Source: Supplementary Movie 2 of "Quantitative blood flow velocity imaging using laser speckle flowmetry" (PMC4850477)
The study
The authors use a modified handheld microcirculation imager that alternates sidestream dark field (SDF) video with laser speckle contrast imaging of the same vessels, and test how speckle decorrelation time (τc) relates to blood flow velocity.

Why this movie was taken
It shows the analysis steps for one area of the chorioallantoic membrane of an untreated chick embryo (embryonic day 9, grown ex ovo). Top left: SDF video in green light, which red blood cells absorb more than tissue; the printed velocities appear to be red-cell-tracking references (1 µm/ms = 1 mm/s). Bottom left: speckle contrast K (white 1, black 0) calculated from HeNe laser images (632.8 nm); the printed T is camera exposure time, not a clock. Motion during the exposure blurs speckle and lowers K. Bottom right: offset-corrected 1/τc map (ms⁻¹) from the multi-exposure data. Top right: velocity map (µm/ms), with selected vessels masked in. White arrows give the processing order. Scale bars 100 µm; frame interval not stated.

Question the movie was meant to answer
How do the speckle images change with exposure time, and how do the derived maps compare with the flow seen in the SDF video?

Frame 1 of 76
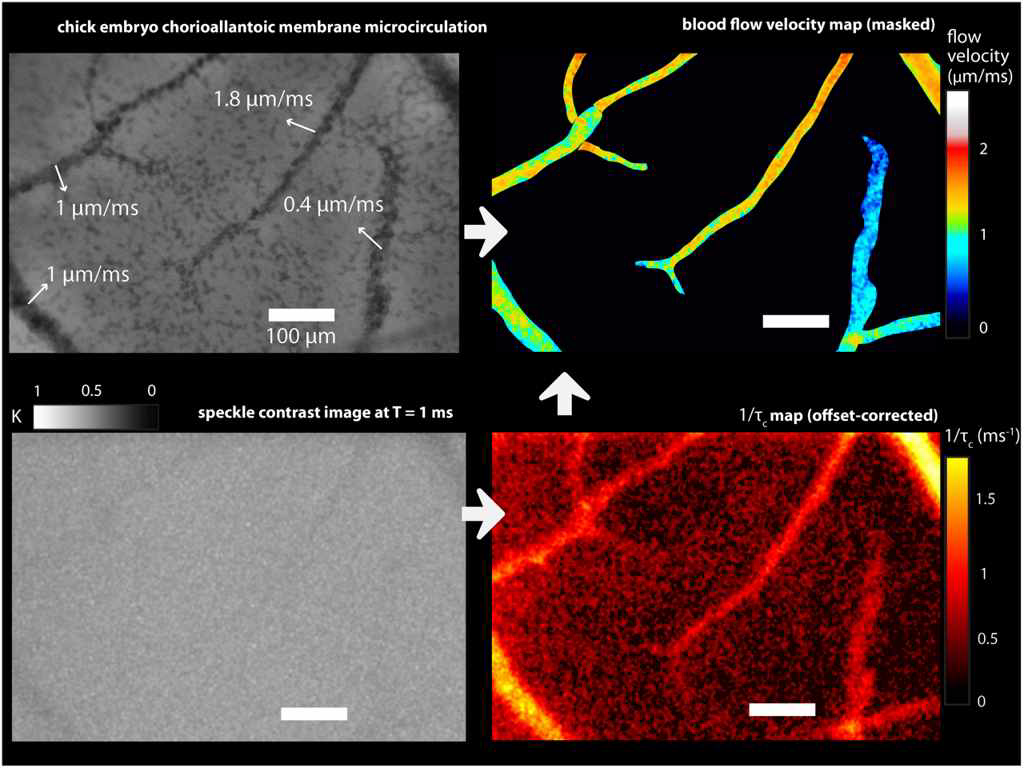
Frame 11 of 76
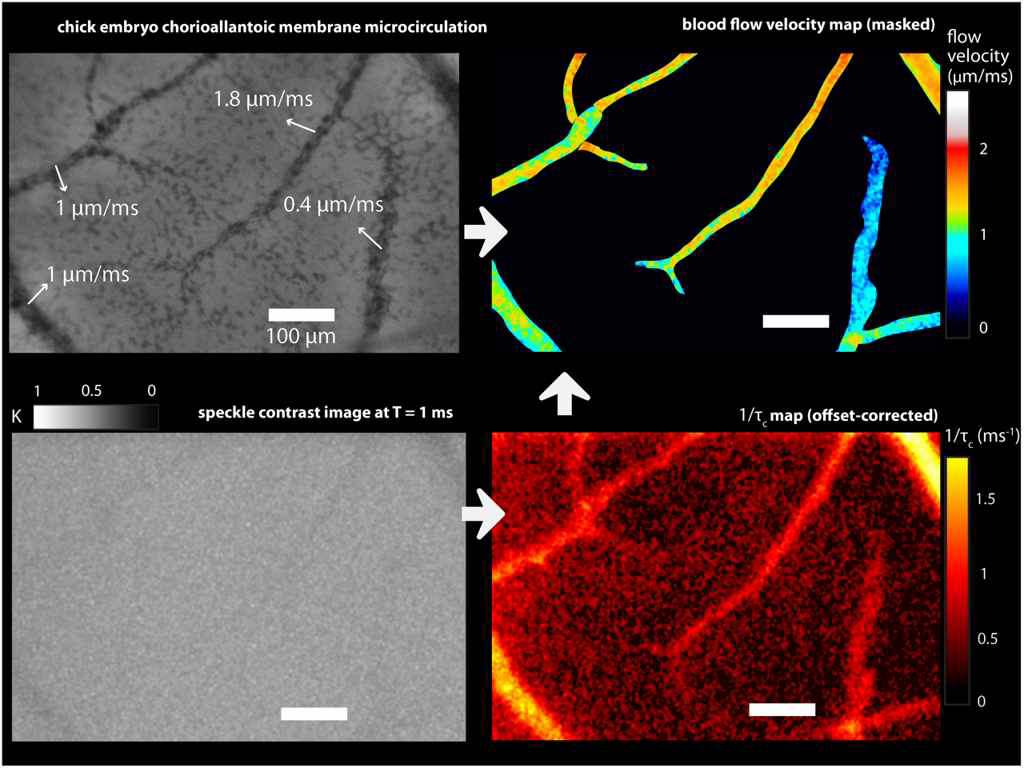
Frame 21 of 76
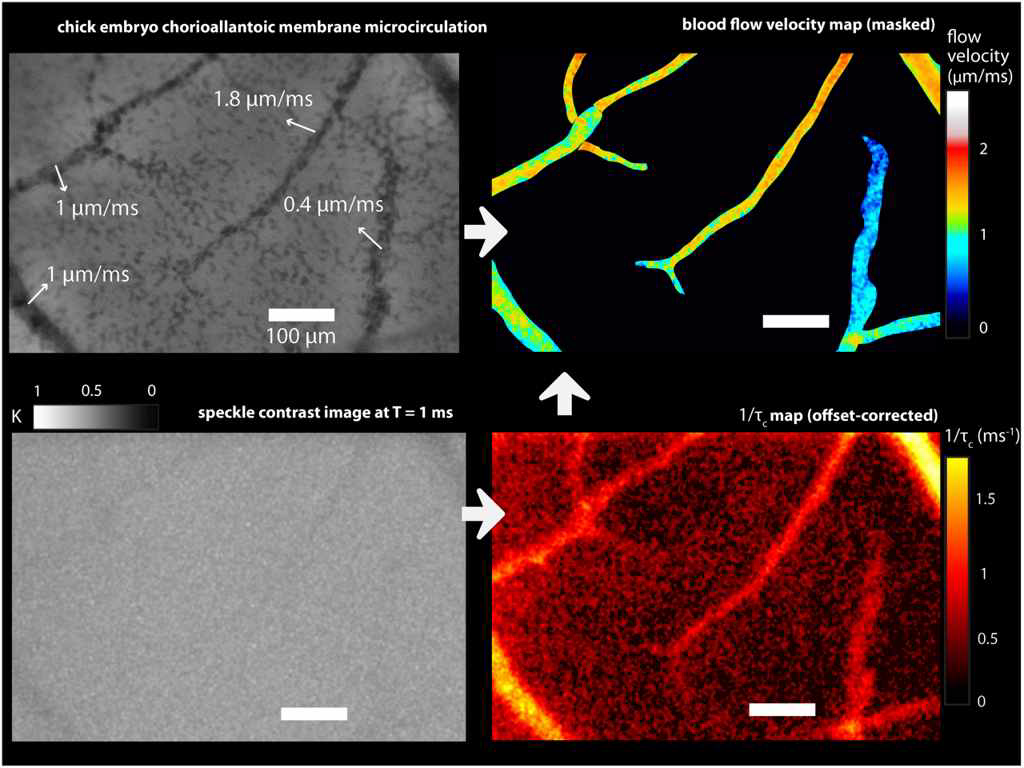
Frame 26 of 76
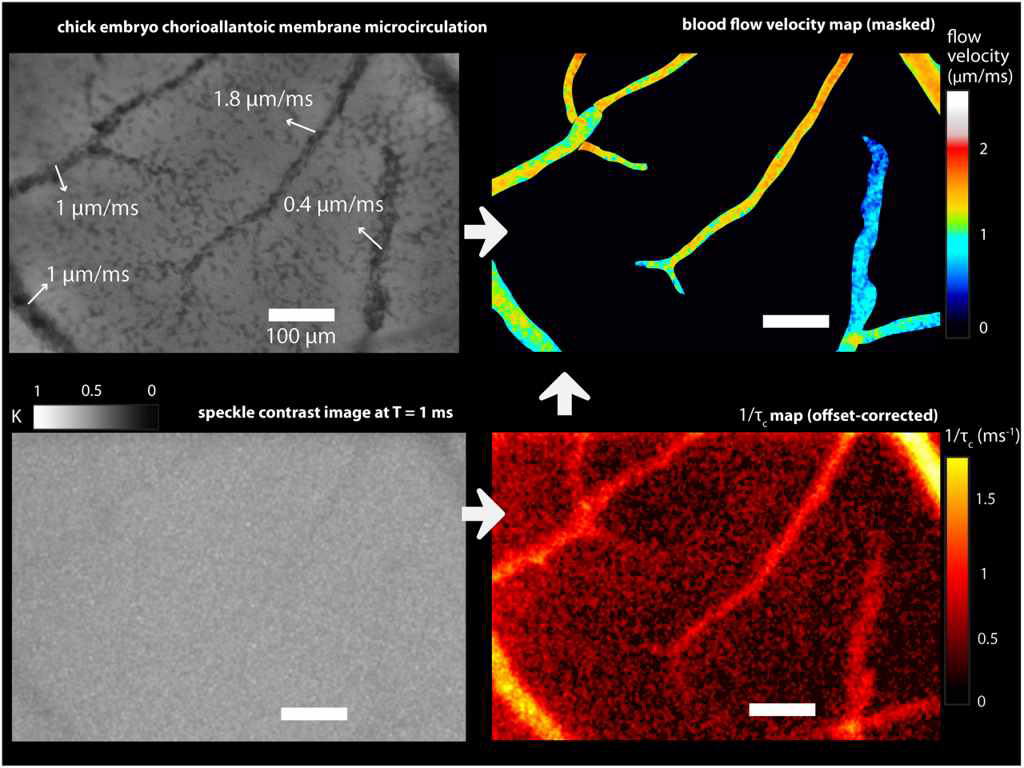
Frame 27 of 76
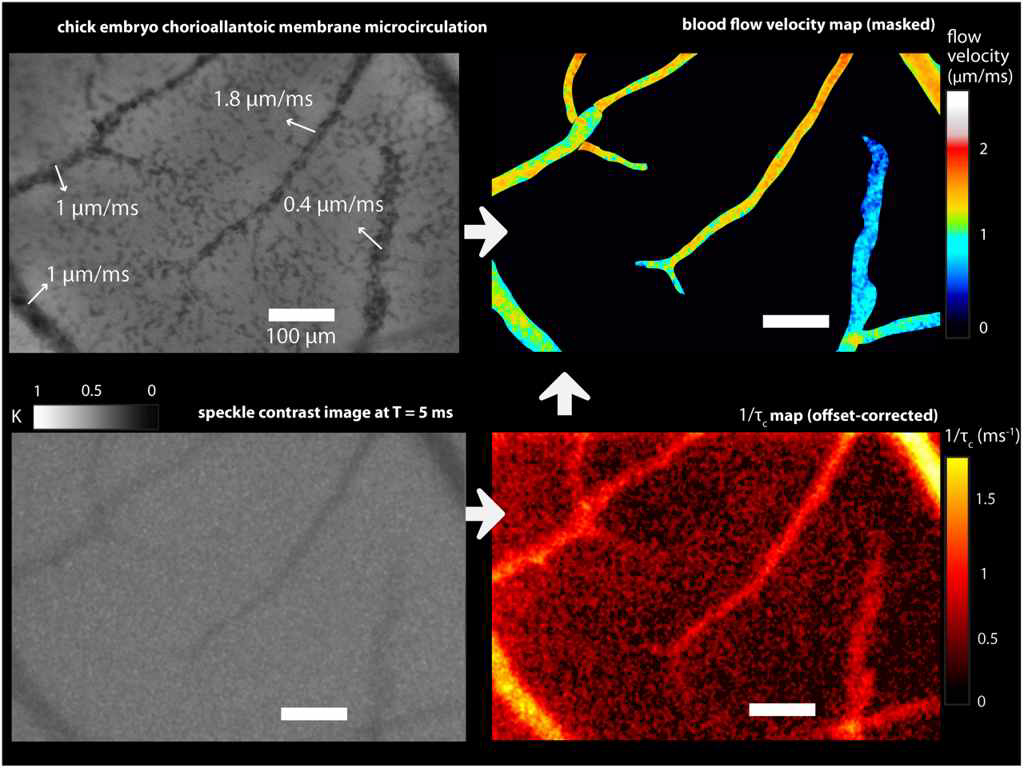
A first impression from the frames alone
The two clocks in the movie disagree: the flow cycle looks too fast for an ordinary day-9 heartbeat. Seen: plexus cells slow near frames 17, 37, 47, 59 and 69 and quicken near 20-21, 31, 41, 51 and 61-62, a cycle of about 10 frames. Cells step about 30 µm per frame in the vessel labelled 1.8 µm/ms and about 6 µm per frame in the one labelled 0.4 µm/ms. Inference: both pairs give a frame interval of about 15-17 ms, so the cycle lasts about 0.15-0.17 s, or roughly 6 per second. Known: the chick heart at mid-incubation normally beats nearer 4 per second, and slower when cooled. So the notes' heartbeat reading is not secure. The heart may be unusually fast, the printed speeds may be peak or differently averaged values, frames may have been dropped, or the cycle may partly come from video resampling. Gradual slowing over several frames argues against single dropped frames.

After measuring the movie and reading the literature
Printed blood speeds imply an implausibly fast heartbeat
Blood in this one chick membrane movie pulses about once every ten frames, but timing the movie from three of its four printed speeds gives roughly six beats per second, whereas the only camera rate the paper states (30 per second, for its laser mode) would give a normal three, so a timing or labelling problem is more likely than a racing heart.

What cannot be tested comes first: no raw timestamps, no software frame-rate setting and no heart recording are available, so the cause of the mismatch is inferred. The evidence is one chick movie, five tracked vessel segments and three of four printed speeds.

Blood in the chick membrane is pushed by the heart, and cells should speed up and slow down with each beat. Here they do, about every 10.25 frames. The whole field shows it (p=0.025 at lag 1; stronger at lags 2 and 3, which overlap) and a pooled fold of five segments picks the same period. Alone, only one of five segments reached significance with the noisier single-pair tracking. The pooled swing is large in four segments (0.6-1.0 of the mean) and small (0.22) in the vessel labelled 1.8, which carries cells toward the upper right. A clock fault should scale all vessels alike, so real pulsation is the better reading.

The reader's steps are also right: about 31 um per frame in the 1.8 vessel and 6-7 in the 0.4 vessel. Those two labels imply 17 ms per frame; the third implies 11-14 ms. That makes roughly six or more cycles per second. Documented chick embryo rates are quoted as 160-300 per minute.

The supplement gives 30 frames per second for this camera, but for laser mode. If the green-light video ran alike, the cycle is 176 per minute, which is ordinary. In the human movie two of four labelled vessels tried were trackable, implying 26 and 39 ms: compatible with 33 ms, but scattered. Cell-sized spots argue against a twofold scale-bar error.

The movie clock itself is uneven. Frames 1 and 2 are identical, and seven steps are about half to two-thirds of normal across vessels. Agreement between vessels is imperfect (r=0.59; pairs 31 and 54 disagree). The pooled cycle survives without the suspect pairs, which were picked by eye from an earlier result.

So the observation is confirmed and the interpretation partly supported. A label or export problem is most likely (0.55). Peak-speed labels or an unreported frame rate remain open (0.18 and 0.17). A truly fast heart is unlikely (0.03).

The source passages and chick figures examined do not mention the cycle or mismatch. Beat-linked flow in this membrane is already known (PMC6303259). What remains is a bookkeeping mismatch in one movie. Whether it touches the paper's plotted chick data is untested.

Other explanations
1. Labels are peak or centre-line speeds with 19-24 ms frames (0.18). For: 4.1-5.0 beats/s. Against: needs 42-52 fps, not stated; Methods describe repeated software measurements with highly variable vessels excluded.
2. SDF recorded or exported on another or uneven clock (0.17). For: seven half-length steps suggest a source finer than the usual step. Against: if labels are right the beat is still about 6/s; if the usual step is longer than 33 ms, the labels are even further off.
3. Heart truly near 6/s (0.03). Against: outside the quoted 160-300 bpm; embryo temperature unreported.
4. Cycle produced by resampling or dropped frames (0.03). Against: unequal swing between vessels and cycle surviving removal of 16 suspect pairs. Not run: a phase-shuffled null of the vessel swings.
5. Scale bar wrong (0.04). Against a twofold error: spots have autocorrelation width 7.1-8.2 um, near the 7.1 um equivalent sphere tabulated for chick cells; a doubled scale gives a panel wider than the stated 1 mm field. The spot size is blur- and compression-limited, so a smaller error is not excluded.
6. Aliased displacement: contradicted in the slow and upper-left vessels by steps growing in proportion with lag; only weakly tested in the 1.8 vessel.

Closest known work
Nearest: PMC6303259 (opened passages), which imaged chick CAM flow at 1000 fps and mapped it around the maximum of the heartbeat, so beat-linked microvessel flow is known; it does not compare printed speeds with a movie clock. PMC7472362 (opened): egg photoplethysmography, ED7-18; quotes 160-300 bpm as the documented range when setting a filter; its ED9 value in Fig. 7 was not read. PMC9954751 (opened passages): CAM mean speeds 0.5 mm/s veins and 1.5 mm/s arteries; does not discriminate the clocks. PMC8669669 (opened passages): CAM video at 50 fps plus a high-speed camera; nothing relevant found. PMC2663815 (opened passages): chick echocardiography at E20, no usable rate. PMC4850477 (opened): the source. Not read: Nadort 2013, reference 1 of the supplement, which might state SDF timing. What is left as new is only the bookkeeping mismatch in this movie.

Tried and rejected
First paths lay off the vessel centres and gave a zero step for the side branch and a blank half of the 1.8 vessel; redone. Single-pair tracking hit search limits and only 1 of 5 segments was significant, so folding was used. Folding removed 16 suspect pairs chosen by inspecting a check, so that choice is not blind. Upper-right long pairs gave a short, poorly correlated step (3.1 um, r=0.10), contrary to a shared long interval. Simple frame blending: no drop in frame variance and two-neighbour fits reach R2 of only 0.43-0.47 at frames 26, 39, 40; not favoured, not fully excluded. Drift not supported. Container frame rate unavailable. Two of four labelled human vessels untrackable.

